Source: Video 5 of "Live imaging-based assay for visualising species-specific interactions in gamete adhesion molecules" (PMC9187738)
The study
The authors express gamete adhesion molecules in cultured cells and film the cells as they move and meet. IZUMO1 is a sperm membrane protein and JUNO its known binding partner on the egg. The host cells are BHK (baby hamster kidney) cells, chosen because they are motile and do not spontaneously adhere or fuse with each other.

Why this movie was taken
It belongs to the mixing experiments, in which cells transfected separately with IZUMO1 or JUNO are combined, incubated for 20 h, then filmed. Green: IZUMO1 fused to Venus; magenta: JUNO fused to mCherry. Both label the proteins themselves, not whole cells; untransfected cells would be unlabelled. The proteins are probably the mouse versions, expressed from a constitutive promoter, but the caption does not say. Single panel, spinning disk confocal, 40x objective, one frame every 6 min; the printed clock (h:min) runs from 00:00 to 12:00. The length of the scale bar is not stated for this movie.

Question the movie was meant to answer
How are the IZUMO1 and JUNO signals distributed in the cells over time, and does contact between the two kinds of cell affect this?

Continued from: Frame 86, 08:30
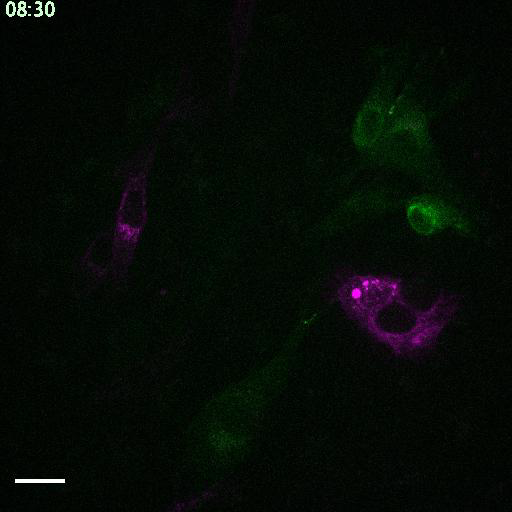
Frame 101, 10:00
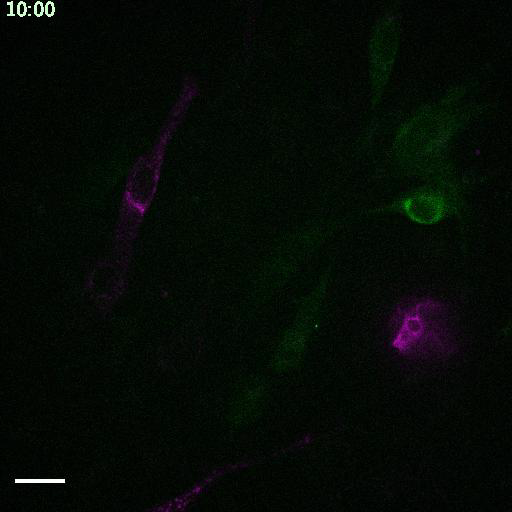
The large JUNO cell rounds up and detaches from most of its spread area, probably to enter mitosis. By 08:48 its arms, large dark area and bright JUNO pools have gone, leaving a compact, mottled body, which fits nuclear-envelope breakdown and Golgi dispersal. Its in-focus outline shrinks by 09:12, and at 09:48 to 10:00 JUNO outlines one or two small dark compartments beside a blurred mass. These could be re-forming nuclei, with a daughter out of focus, or vacuoles in a stressed or dying cell; I see no furrow or separate daughter.

As the JUNO edge withdraws, the IZUMO1 streak that faced it condenses to one spot by 08:48 and stays nearly in place while its cell extends past it. A spot left after JUNO retreats would fit a brief contact that broke, like the remnant seen earlier on another IZUMO1 cell, but no JUNO is visible in it, so a fold is equally possible. The two converging IZUMO1 cells separate without a tether, and their bright mark fades by 09:12, favouring a transient fold.

Elsewhere, the elongated JUNO cell stretches, its JUNO still largely perinuclear. I see no new IZUMO1–JUNO contact or fusion, although IZUMO1-Venus is now dimmer overall, which would hide weak contacts.

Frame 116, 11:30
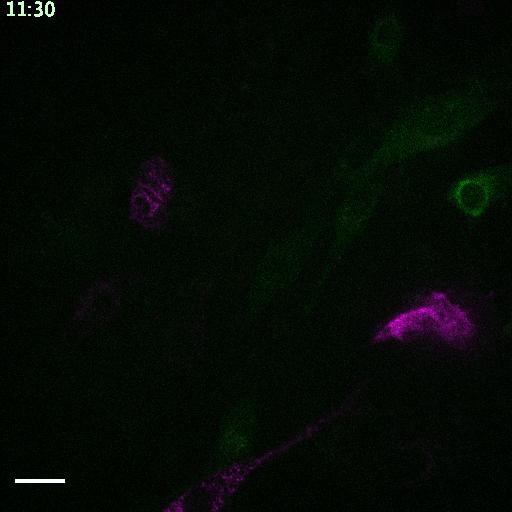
The elongated JUNO cell rounds up, probably for mitosis and without help from an IZUMO1 partner, as none touches it. From 10:12 its perinuclear JUNO pool becomes more punctate while its processes shorten. Between 11:00 and 11:12 it becomes an oval with no clear nuclear gap, fitting Golgi dispersal followed by nuclear-envelope breakdown. At 11:24 it bulges into two offset lobes, and by 11:30 JUNO lies in strands across its middle, perhaps rearranged ER membranes, beside a small dark area; this may be early division, but no complete furrow is visible. A fainter JUNO cell with its own nucleus is left behind, so I had wrongly treated the overlapping pair as one cell.

The large JUNO cell shows bright and dim lobes around a changing dark compartment, then a tapered crescent at 11:30. It could be respreading, but more than 2.5 h without distinct daughters weakens my mitosis reading and makes stress or failed division more plausible.

The bright IZUMO1 cell loses its long process and migrates away, keeping mostly perinuclear signal. A dim IZUMO1 cell nears the lower JUNO cell's advancing process without an IZUMO1 line, so adhesion is not shown; nor is fusion.

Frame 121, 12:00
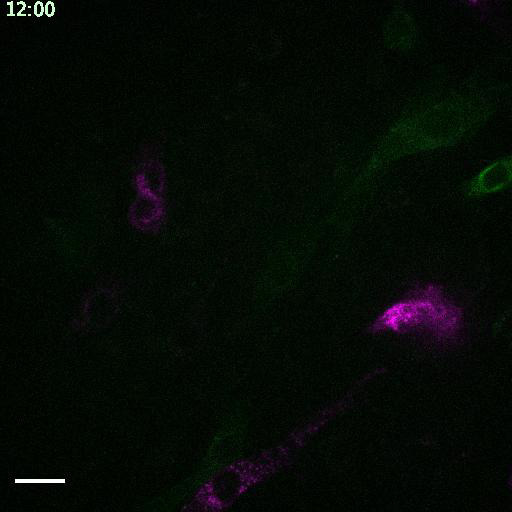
The rounded JUNO cell probably completes mitosis without an IZUMO1 partner. Its lower dark area enlarges, and by 11:54 to 12:00 JUNO rings two nucleus-like compartments, with a bright pool at the narrowed waist between them. That fits nuclear envelopes re-forming in two daughters while Golgi membranes reassemble, although the two are not yet separate and a binucleate cell remains possible. The large JUNO cell regains a granular JUNO pool at its tapered end, which suggests secretory membranes reorganising, but it shows no daughters.

The lower JUNO cell migrates on, its nucleus coming into view behind a lengthening process. The dim IZUMO1 cell stretches along its flank without a bright line. This is weak evidence against binding, because that cell expresses little IZUMO1, it may lie at another height, and even the bright IZUMO1 cell now shows only about half its earlier Venus signal, probably through bleaching. The bright IZUMO1 cell elongates and leaves, its signal still perinuclear.

Across the movie, IZUMO1 concentrates at many JUNO contacts within minutes and is lost as they break, sometimes leaving IZUMO1 on the JUNO cell; JUNO enrichment is less certain, and cell-wide mixing never appears.

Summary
IZUMO1 and JUNO sit mostly in secretory-pathway pools and fainter membrane signal. Where partner cells touch, IZUMO1 accumulates at the border, probably trapped by binding. At 00:00 one pair is already joined by an IZUMO1 line. The JUNO cell then crawls onto a second IZUMO1 contact, and its interfaces become caps, beads and lines as bonds are apparently lost behind and kept or formed ahead. The first IZUMO1 cell rounds for mitosis, draws out a tether (01:54–02:00) that breaks by 02:12, and divides; IZUMO1 puncta stay with the JUNO cell. Both daughters meet JUNO again: one re-engages at 03:06–03:18, while the other leaves IZUMO1 marks on a JUNO cell it passes (03:18–03:48) and then adheres to a third (03:30 onward). The JUNO cell rounds at 04:54 with its contact intact and probably divides by 05:06–05:18, one daughter out of focus, before leaving the field. A large JUNO cell probably touches the bright IZUMO1 cell with faint arms from about 03:12 and with a broader process from 05:36; that contact tears between 06:18 and 06:36, again leaving IZUMO1 with the JUNO cell. Later contacts are few or doubtful. A JUNO cell without a visible partner probably divides near 12:00. Labels never mix cell-wide.

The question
The movie answers it partly. For IZUMO1 the effect is strong: lines or patches at JUNO borders (00:00, 02:00, 03:42, 06:06), new enrichment within minutes of re-contact (03:06–03:18), loss of the bright edge after separation (06:36–07:30), and IZUMO1 spots left on JUNO cells, matching the supplement's title for this movie, IZUMO1 translocation to a JUNO-expressing cell. For JUNO the answer is weaker: overlap at 01:24, where JUNO in the cap exceeds the typical level in its cell, and at 04:36 suggests enrichment, but intracellular JUNO, stacked cells and the file's coarse colour detail, which blends the labels on thin lines, could add to it. Another movie of the study shows bright JUNO together with IZUMO1 at contacts more clearly. Some close pairs show no line (07:30–08:12, 12:00), and some bright IZUMO1 has no visible JUNO (08:30 between two IZUMO1 cells), so neither proximity nor brightness proves binding. Late absences are weak evidence, because Venus signal falls by about half in a cell that can be followed. This movie has no JUNO-negative or binding-deficient control. Fusion between the two cell types is unsupported, though no cytosolic marker tests it; IZUMO1 alone can fuse BHK cells (PMC9671554), so overlapping IZUMO1 cells with several nuclei deserve a check.

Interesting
Contacts may tear donor membrane that the JUNO cell then takes up. IZUMO1 spots remain after separation in three JUNO cells (02:12, 03:18, 06:36); in the first they disperse ahead of and behind the nucleus, and in the third they vanish by 08:12, too fast for the slow overall dimming, as if Venus were quenched in lysosomes. Transfer is fairly secure, internalisation only moderately. VE-cadherin is known to pass between endothelial cells by trans-endocytosis (PMC3946293). Surface antibody labelling, a pH-resistant tag, lysosomal markers and dynamin or actomyosin inhibition would test it.

Adhesion may respond differently to cell rounding. The dividing IZUMO1 cell pulled a tether that broke (01:54–02:12), whereas the rounding JUNO cell kept a straight contact through its probable division (04:54–05:30). This could reflect contact size or cortical tension; two cases make it speculative. Synchronised cells, a chromosome marker and 3D imaging would test it.

The interface changes reversibly between lines and beads (02:00–02:18, 04:36). The change is clear, its cause uncertain: traction could cluster bound pairs, or membranes could fold. Photobleaching recovery, super-resolution or electron microscopy, and actomyosin inhibition would separate these.

